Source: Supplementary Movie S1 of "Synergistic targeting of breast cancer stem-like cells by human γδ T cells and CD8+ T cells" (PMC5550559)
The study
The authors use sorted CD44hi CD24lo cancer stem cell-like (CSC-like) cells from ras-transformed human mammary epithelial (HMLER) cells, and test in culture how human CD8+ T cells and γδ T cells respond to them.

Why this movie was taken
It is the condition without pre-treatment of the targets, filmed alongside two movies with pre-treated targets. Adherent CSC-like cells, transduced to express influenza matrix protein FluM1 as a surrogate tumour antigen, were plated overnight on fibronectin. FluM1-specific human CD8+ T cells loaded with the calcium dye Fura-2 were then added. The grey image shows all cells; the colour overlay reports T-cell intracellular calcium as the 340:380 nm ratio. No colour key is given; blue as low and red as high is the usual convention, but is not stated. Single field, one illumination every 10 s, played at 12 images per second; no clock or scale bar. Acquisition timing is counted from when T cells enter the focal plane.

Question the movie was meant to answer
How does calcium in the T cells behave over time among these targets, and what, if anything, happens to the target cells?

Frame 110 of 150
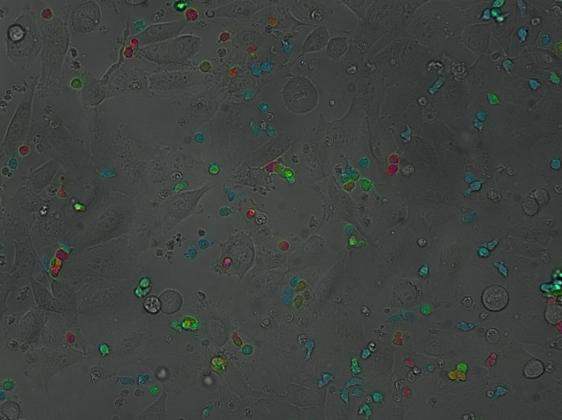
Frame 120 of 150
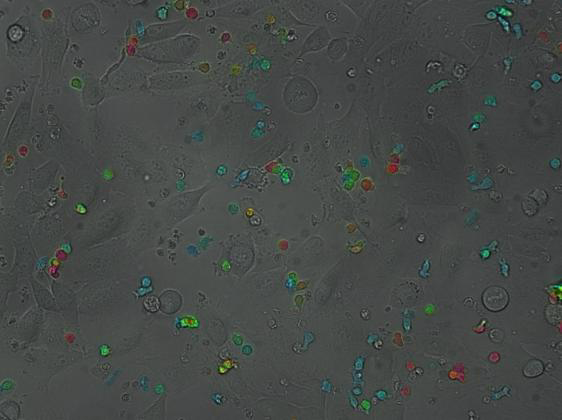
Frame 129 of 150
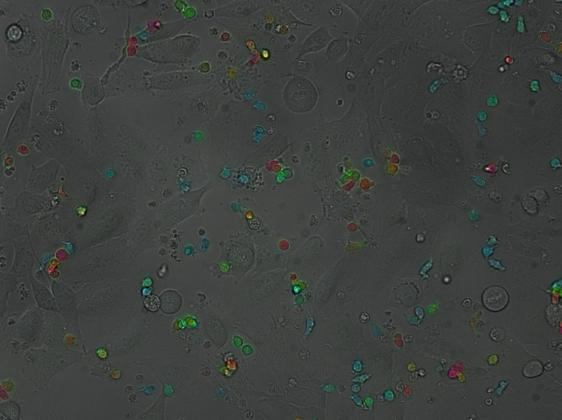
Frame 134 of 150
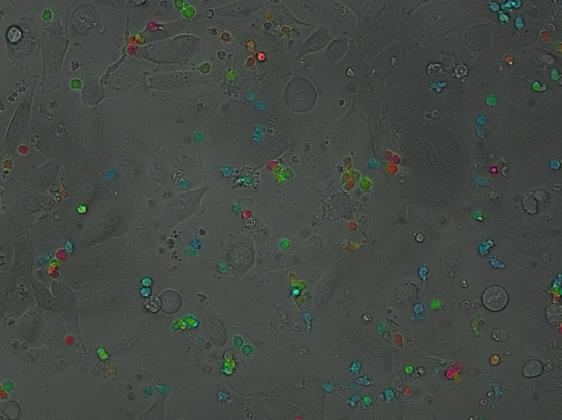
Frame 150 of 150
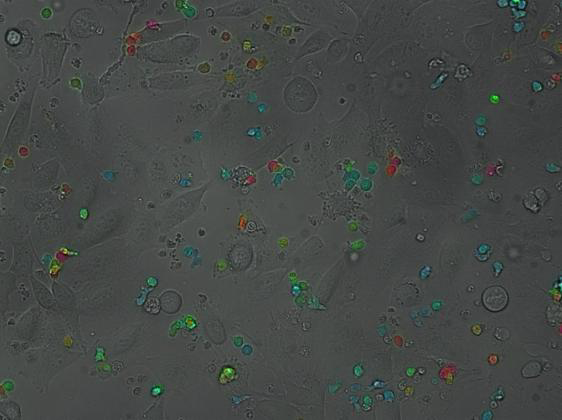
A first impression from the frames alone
T-cell calcium switches off while the touched target disintegrates. Frames: the thin target becomes granular from about frame 120-124 and draws in to a coarse beaded patch by 145-150. The group at its upper edge goes from mixed high/moderate ratios (124-132) to low-to-moderate (141-150), while the adjacent pair stays high. Established knowledge: cytotoxic T cells can end signalling and detach once a target is dying. Inference: the dying target may be what ends signalling, through lost antigen contact or a death-dependent release cue, rather than a generally weak contact as the notes assumed. The T cells at the lower edge also ease from high toward moderate by 150, which fits a target-level cause. This is one target and the cells do not clearly detach.

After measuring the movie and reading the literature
Calcium fall beside one dying target isn't general
Killer T cells around one disintegrating tumour cell do lose raised calcium near the end of the film, but none of nine T cells followed on six other dying targets in the sister films switched off, so a general death-triggered off-switch is not supported.

What cannot be tested comes first: these films have no death reporter, no blockade and no untreated repeat, so cause is open. The claim I keep is narrow: a general death-triggered calcium off-switch is not supported.

The observation itself is real at one target. Its texture more than doubles (fitted onset frame 119, speckle a few frames sooner) while bare and intact areas stay flat. Of five T cells traced on it, three at the upper edge end at about 0.2 and two below at about 0.4-0.5, with no clear detachment.

The sequence is not a simple switch-off. The right cell and the lower round cell rose together at about 114-117, stayed high for some 20 frames during breakup, and only then fell. The right cell had pulsed and gone low once already, and the lower-left cell flickered throughout. The comparison pair touches targets that also turn granular, too late to test the delay.

In S2 and S3, T cells chosen at breakup onset and followed forward did not switch off: 0 of 9 cells on 6 targets ended below 0.4. Three of 9 fell modestly, no more often than high cells elsewhere (10 of 31, 11 of 47). In S1 itself, a second target disintegrates while a T cell at its edge is still red about 50 frames later, and a blue T cell that crawls onto the remains turns green, with a red cell there at 150 (by eye). So remains may still stimulate T cells.

Evidence the other way: on the thin target all three clearly high cells fell by >0.2, against 2 of 10 high immobile cells elsewhere in one S1 set, though 7 of 17 in a broader set. Their near-joint fall suggests some shared cause. S2/S3 targets were pre-treated, which raises MHC class I and CD54, so a stop limited to low-antigen targets is not excluded; it rests on one target.

My best explanation is pulsed, weak signalling on untreated targets, in line with the paper's low control trace; this is inference. The paper reports killing and field-mean calcium, not calcium aligned to target death. Calcium preceding perforin damage, with several killers per target, is published (PMC8410835), as is T-cell-side termination of signalling (PMC7614748). What is left is one target's timing, of low interest.

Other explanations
Target death ends signalling (lost antigen or a release cue): about 20%, and only for untreated, low-antigen targets. For: order of events at 1 target, near-joint fall, 3 of 3 against 2 of 10 elsewhere. Against: red edge cell at S1 target 2 (it may be held on a strand rather than on the body), 0 of 9 in S2/S3, though pre-treatment raises MHC class I and CD54 (Figs 3c, 5a,b), which could keep antigen signals alive on remains. The comparison pair cannot test it: only about 13 frames follow its target's onset.
Bleaching, focus or display drift: about 10%. For: slow decline in many cells in all films (7 of 17, 10 of 31, 11 of 47). Against: comparison pair unchanged (0.82 to 0.84), fast falls to blue-green in single cells.
T-cell damage or dye leak: about 5%. Shape and colour are kept; no permeability marker.

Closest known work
Nearest opened: PMC8410835 (read in part): Fura-2 CTLs on targets, 80-85% with calcium events; 40% of calcium-positive contacts with adherent melanoma coincide with or precede a perforin event; several CTLs per kill. Same: CTL calcium before target damage, several CTLs per target. Differs: the parts read do not follow CTL calcium after target death.
PMC7614748 (opened, passages): TCRs shed in ectosomes end signalling and aid detachment; same question, T-cell-side mechanism, no calcium on dying targets in passages read.
PMC5550559 (source; opened in part).
PMC4354371: tried, not in the open collection; id and content from memory (prolonged synapse after failed killing), a lead only.
Left as new: only a description of one target's timing; no new principle.

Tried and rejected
My first S2/S3 count (9 cells, none below 0.57) seeded most T cells at late frames, which could miss cells that had switched off or left; replaced by forward tracking from onset. Forward seeding at S1 target 2 found no cell within its radius, so that case was read by eye. Texture maps were swamped by moving cells and gave NaN, so dying targets were picked by eye; onsets for E2, E6, F2 and S1 target 2 are by eye. Fall against nearby texture: no significant correlation in any film, but S3 leaned towards larger falls with texture rise (rho -0.30, p 0.08, from 119), and n is small in S1. Pattern self-correlation fell in bare and intact areas too, so could not date onset. Single-frame hue is noisy from compression; medians were used.

